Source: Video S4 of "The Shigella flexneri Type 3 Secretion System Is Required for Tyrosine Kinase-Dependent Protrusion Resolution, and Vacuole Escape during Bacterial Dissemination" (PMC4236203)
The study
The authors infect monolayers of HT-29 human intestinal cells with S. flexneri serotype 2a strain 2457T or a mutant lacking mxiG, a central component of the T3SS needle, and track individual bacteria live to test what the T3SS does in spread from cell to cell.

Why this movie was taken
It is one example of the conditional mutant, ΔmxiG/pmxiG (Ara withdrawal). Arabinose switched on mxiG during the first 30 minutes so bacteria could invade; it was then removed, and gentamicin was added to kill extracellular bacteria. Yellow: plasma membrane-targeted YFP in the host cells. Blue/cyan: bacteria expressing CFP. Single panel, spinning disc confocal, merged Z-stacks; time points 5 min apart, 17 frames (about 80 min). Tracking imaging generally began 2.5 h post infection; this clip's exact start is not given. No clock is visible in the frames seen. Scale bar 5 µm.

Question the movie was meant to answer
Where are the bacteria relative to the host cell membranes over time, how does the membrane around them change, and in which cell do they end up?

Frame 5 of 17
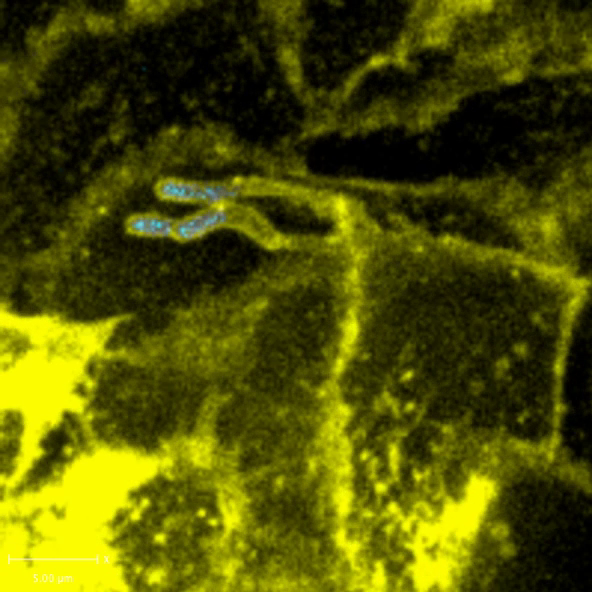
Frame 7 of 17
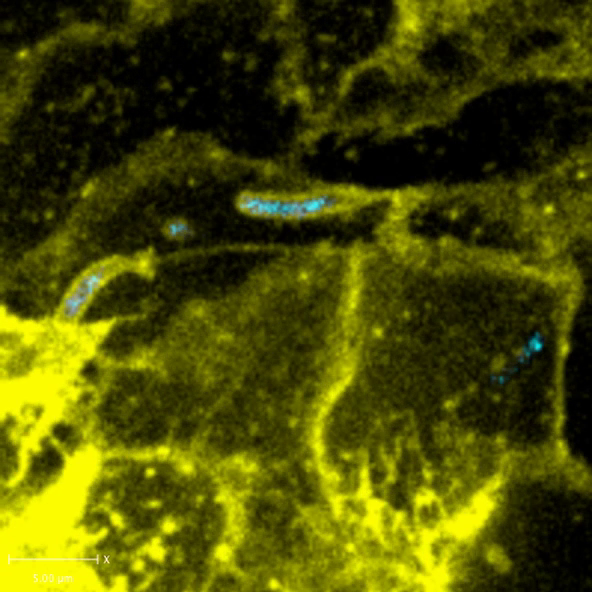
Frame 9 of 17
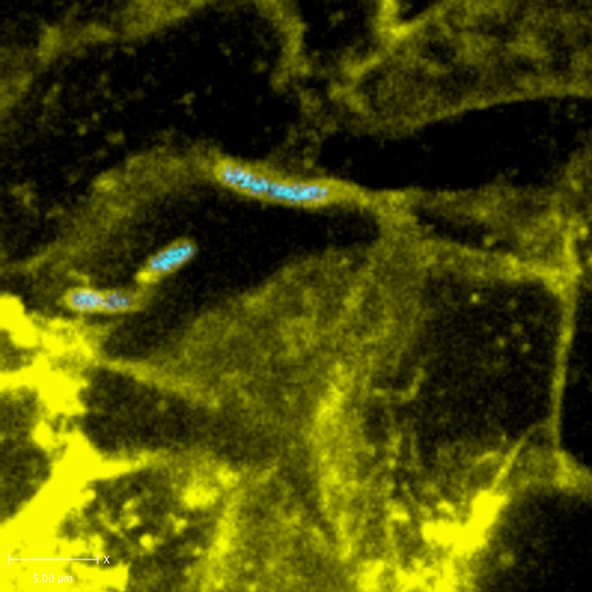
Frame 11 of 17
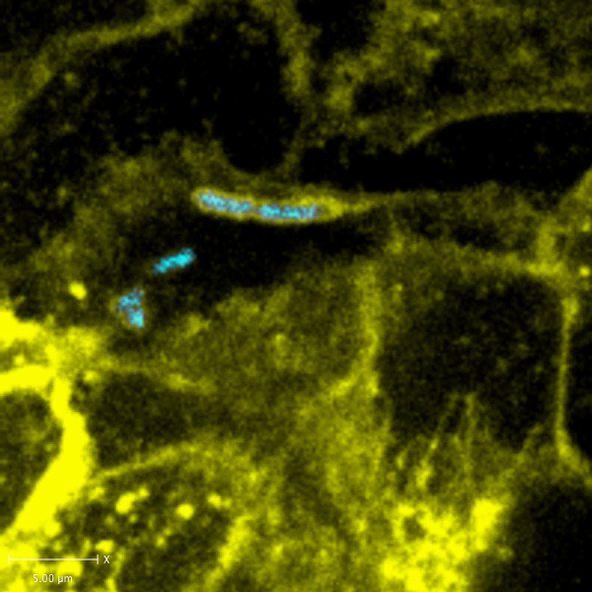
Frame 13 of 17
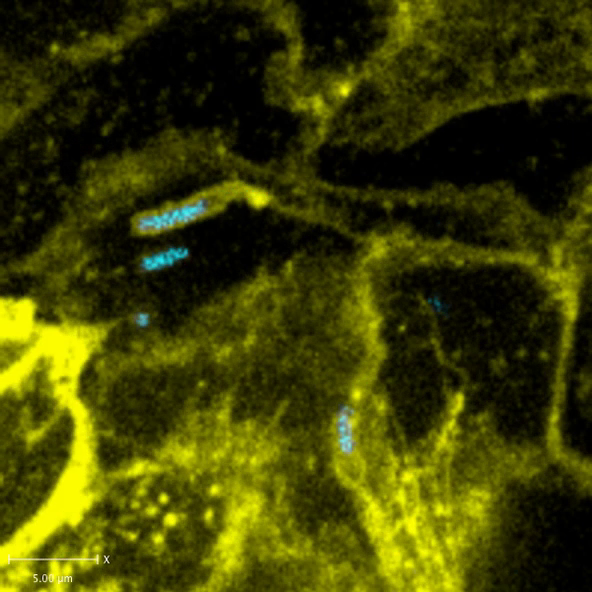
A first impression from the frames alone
In both lineages the new daughters lie side by side before one runs outward alone. Seen: the lower rod forms two end-to-end segments (frame 5), then two parallel, YFP-edged rods (frame 6), then one daughter is far out (frame 7). The upper rod has two end-to-end segments (frame 11), then two parallel rods at a tip that has not advanced (frame 12), then one is farther out (frame 13). Established: IcsA sits at the old pole and actin pushes from it, so the rear daughter should inherit the loaded pole. Inference: the rear, IcsA-bearing daughter may slide past its sister and become the new leader, leaving an IcsA-poor, non-motile sister behind. Division would then act as a motor restart and also set unequal sibling fates, which could explain the still inner daughter. The identity of each daughter is not resolved at 5-min intervals.

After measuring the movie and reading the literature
Rear sister may overtake after dividing
In one of two bacterial divisions inside finger-like protrusions, length and position suggest, without proving, that the rear sister slid past the front one and ran on alone; the second case is unclear and the motor was not imaged.

What is missing comes first: images are 5 min apart, no frame shows one sister passing the other, and neither IcsA nor actin is imaged. Cause is untested.

Bacteria that push into a neighbouring cell travel in a narrow tube of host membrane. The reader noticed that rods dividing there came to lie side by side before one ran out alone. The full sequence is seen in 1 of 2 lineages.

In the lower lineage a single rod (frame 4) becomes two end-to-end segments (frame 5), then two staggered parallel rods with their own membrane edges (frame 6). By frame 7 one rod is 6-7 µm away. Drift is negligible and no splice is seen.

Identity can be partly recovered, because the division was unequal. The front daughter measured 38-40 px and the rear 48-49 px; afterwards the stayer measured 42-44 px and the runner 55-57 px, with the same order at five thresholds. The spot left in frame 7 sits 4 px from the front daughter's old place and 32 px from the rear daughter's. The runner's membrane tail joins the tether to the donor cell. Against this, total CFP loses the order after the run (93 and 92, then 103 and 92), tilt does not discriminate, and projected length can fall from 55 to 30 px in one interval. I put the rear daughter at about 70%.

The upper lineage is undecided. Two segments show by frame 10, the rods lie parallel in frame 12 at a tip that had not advanced, and one is 3.3 µm farther out in frame 13. Sister lengths differ too little, and the other sister is not visible; basal planes were left out of the stacks.

The wider claims are not shown. Tips also run out without division (frames 3-4) and retreat later, so a 'restart' is unproven. After frame 8 both lower sisters stay nearby, so confinement could explain stillness.

Of 4 other movies, none shows the full sequence with identity. S5 shows parallel sisters and a run on a side branch; S3 shows parallel rods in vacuoles. Wild type gave no adequate test.

The source, the nearest paper, reports division and branching in this mutant, not which sister leads. Fig 5B omits the parallel pair, and its 15' panel looks like movie frame 13. That IcsA sits at the old pole is known. What remains new is one probable overtaking, in one movie of one mutant.

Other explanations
1. Front daughter ran, rear stayed (about 25%, lower lineage). For: total CFP no longer orders the sisters, and the shorter journey (5.9 against 7.2 µm). Against: length order and spot position.

2. Division is unrelated to outward runs, so there is no 'motor restart' (about 60%). For: the upper tip went out 56 px in frames 3-4 with no division, drifted back to x 246 by frame 8, crept out to 196 by frame 11, and retreated in frames 15-16. Against: in both lineages a long outward move follows a parallel pair.

3. Passive buckling causes the parallel arrangement (about 50%; compatible with overtaking). For: parallel rods in vacuoles in S3. Against: it does not explain a run of 6-7 µm.

4. Focus or Z-selection artefact (about 10% for the lower run, about 40% for the missing upper sister). Basal planes were excluded from the merged stacks.

5. Unequal sibling fates set by IcsA (about 15%). Against: after frame 8 the runner also stays nearby, (99,299) to (144,318) by frame 12, and the stayer moves from (181,241) to (168,251) by frame 17. Confinement could hold both.

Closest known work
Nearest: PMC4236203, the source (opened by keyword). Same: division and branching of protrusions in this mutant. Left as new: one lineage in which the rear sister probably became the leader.
PMC3937361 (opened by keyword): IcsA exposed at the old pole, where the actin tail forms. Supplies the premise; no sister tracking in the passages read.
PMC2699634 (opened by keyword): Listeria ActA becomes bipolar before division, so each daughter starts unipolar. Differs: other species, both daughters loaded, no overtaking.
PMC12421969 (opened by keyword): tracks Shigella spread every 5 min and marks divisions; no sister order in the passages read.
PMC12165337 (opened by keyword): vacuole-like protrusions with tethers (abstract); nothing on daughters in the passages returned.
PMC6526709 and PMC4786538 (opened by keyword): polar IcsA and dissemination; no sister order found.
Older work on IcsA and actin in dividing Shigella is a memory lead only; searches did not return it.

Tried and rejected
Drift and splice check: nothing found. Length as identity tag: works in the lower lineage, fails in the upper. Total CFP as identity tag: order lost after the run. Tilt as identity tag: not decisive. Watershed of the frame-8 upper rod was uneven (67/31) and not used. 'Runs happen only after division': rejected by frames 3-4. 'Only the inner daughter is still': rejected. Sister identity in S5: too many rods of similar length.

